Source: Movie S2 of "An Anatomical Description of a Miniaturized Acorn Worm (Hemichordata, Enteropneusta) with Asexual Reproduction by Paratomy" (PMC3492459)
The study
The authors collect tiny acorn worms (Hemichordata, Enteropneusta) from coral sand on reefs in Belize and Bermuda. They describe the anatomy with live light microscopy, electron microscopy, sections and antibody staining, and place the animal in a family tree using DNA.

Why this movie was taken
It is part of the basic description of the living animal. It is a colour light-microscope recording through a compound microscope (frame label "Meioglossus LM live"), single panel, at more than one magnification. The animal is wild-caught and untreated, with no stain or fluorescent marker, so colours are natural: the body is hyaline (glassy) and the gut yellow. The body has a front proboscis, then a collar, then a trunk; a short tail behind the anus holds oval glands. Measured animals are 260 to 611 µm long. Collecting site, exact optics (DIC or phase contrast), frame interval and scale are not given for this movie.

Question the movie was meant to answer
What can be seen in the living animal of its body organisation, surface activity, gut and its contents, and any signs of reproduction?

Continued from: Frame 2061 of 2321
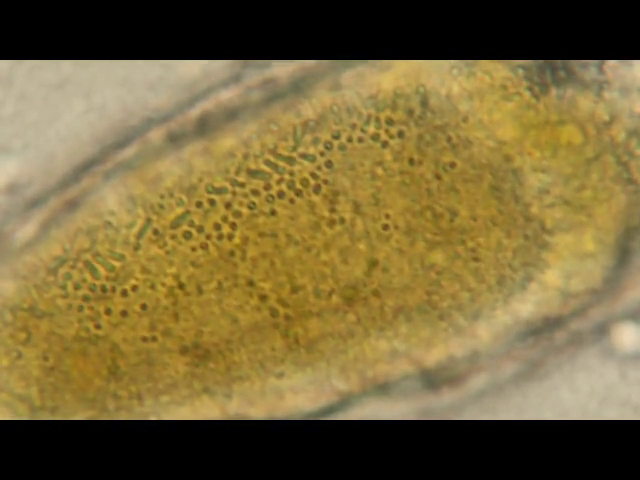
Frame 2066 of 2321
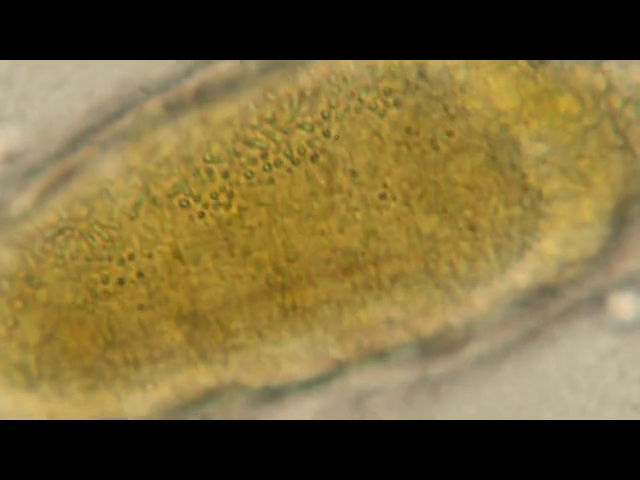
The gut does nothing visible here. The worm and the round body in the water beside it shift together by the same amount, so this is movement of the view and not crawling or gut squeezing. The isolated dot in the core and the small groups near the flank keep their spacing, as expected of bodies anchored in tissue.

A small focus change again separates the inclusions. The rods lying sideways near the flank fade into fine streaks, while several dots farther over the core stay sharp and dark. Rods standing on end would span more depth and so stay visible longer, which modestly supports the idea that dots and rods are one kind of body seen from different angles. Spherical granules at a slightly different level of the curved wall would do the same.

The core now shows short, fine streaks, perhaps blurred inclusions or gut-cell boundaries, and still no passage from its blunt front.

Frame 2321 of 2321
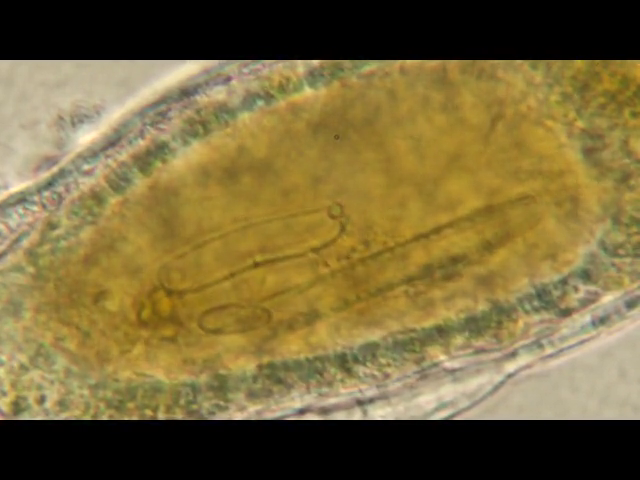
The gut cavity holds several swallowed, probably algal, shells, and at least one of them is tumbling. As focus passes below the dot-studded lining, clear-walled outlines appear: a long, narrow shell, ovals and rounded oblongs, probably diatom frustules. A granular clump near the rear and small spheres, probably food remains or oil droplets, lie with them. The dense core is therefore largely lumen, ringed by a granular, palisade-like lining beneath layered muscle and skin.

The long shell and the clump roughly keep their places along the gut. An oval beside the clump, first lying almost along the gut, swings up through intermediate positions until it stands steeply as a rounded rod, while the lining next to it stays sharp and still. Refocusing cannot easily explain so smooth a turn, though later swaps between outlines may be focus. The spheres change position too, so the contents are really being stirred. Cilia probably drive this, since the wall shows no squeezing; a pale fringe along the cavity's edge would fit cilia or microvilli, but no beating is resolved.

When the view slides briefly tailward, the gut sac ends bluntly against pale, vesicle-filled tissue. No passage forward from the sac's blunt front is visible, and no division is seen.

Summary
This worm is building a second individual within its own body by what is almost certainly paratomy, the fission known for Meioglossus (PMC11039715). By frame 301 the view has passed from the parent's proboscis, collar and yellow gut across a deep constriction to a new proboscis, collar, gut sac and the only tail. Closer views (591–871) show these lobes holding their shape, so they are built structures rather than a passing contraction. By 746 a loose particle has moved tailward along the skin in bursts, partly while the view was still, probably driven by epidermal cilia. After a cut at 901 the same worm returns: a flank-to-flank boundary lies between the bodies, but fine strands still cross it (901–1191). Furrows mark off the new head (1236–1281), and by 1636 it shows a layered collar and a flickering, probably ciliary, fringe. Division never advances on camera. The rear gut holds anchored rods and dots in its lining (1866–2066). By 2321 focus reaches the lumen, where swallowed, probably diatom, shells lie, and one shell tumbles and small spheres shift without wall squeezing, suggesting ciliary stirring. Frame intervals are unknown, so no rates can be given.

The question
The movie answers much of it. Body organisation is clear: two serial sets of regions end in one tail (1, 301, 591, 746). Gut contents are clear in the rear sac (1, 2321), and they move there, although identifying the shells as diatoms is only probable. Surface activity is indirect but consistent: one particle travels tailward (641–746), and hair-like lines at the new head's furrow change quickly while the skin outline beside them stays still (1346–1636). Single strokes are not resolved and no crawling is seen. Asexual reproduction is strongly supported, because a differentiated head precedes separation (301–1691), but no worm divides. No eggs or embryos are seen and no testis or sperm can be identified, although dark granular patches in the flanks (871, 1691) remain unexplained; the genus is known to carry sperm, while no female has been found (PMC11039715). Gut continuity between the two bodies remains unproven.

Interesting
First, the parent's gut tapers into a closed-looking cone with nested ovals and a granular cluster (746–871), yet strands that look like muscle cross the boundary into the new proboscis (901–1191). The guts may separate before the body wall does. Confidence is low to moderate. Phalloidin staining, serial-section electron microscopy or feeding fluorescent beads would show what remains continuous.

Second, rods and dots stay fixed in the rear gut lining through refocusing (1866–2066). That they are anchored is fairly sure. Whether they are storage granules, secretory granules or symbiotic bacteria is open. DNA staining, bacterial 16S in situ hybridisation and electron microscopy would distinguish these.

Third, the rear sac stirs large shells (2066–2321) although no passage from its own new pharynx is visible, while the parent gut shows no clear shells in the planes seen (641–746). The rear individual may be digesting food taken in before the constriction formed, while its own mouth develops. This is a guess, since the parent's lumen may simply be out of focus. Confocal stacks, pulse-feeding with labelled diatoms and following isolated worms through fission would test it.

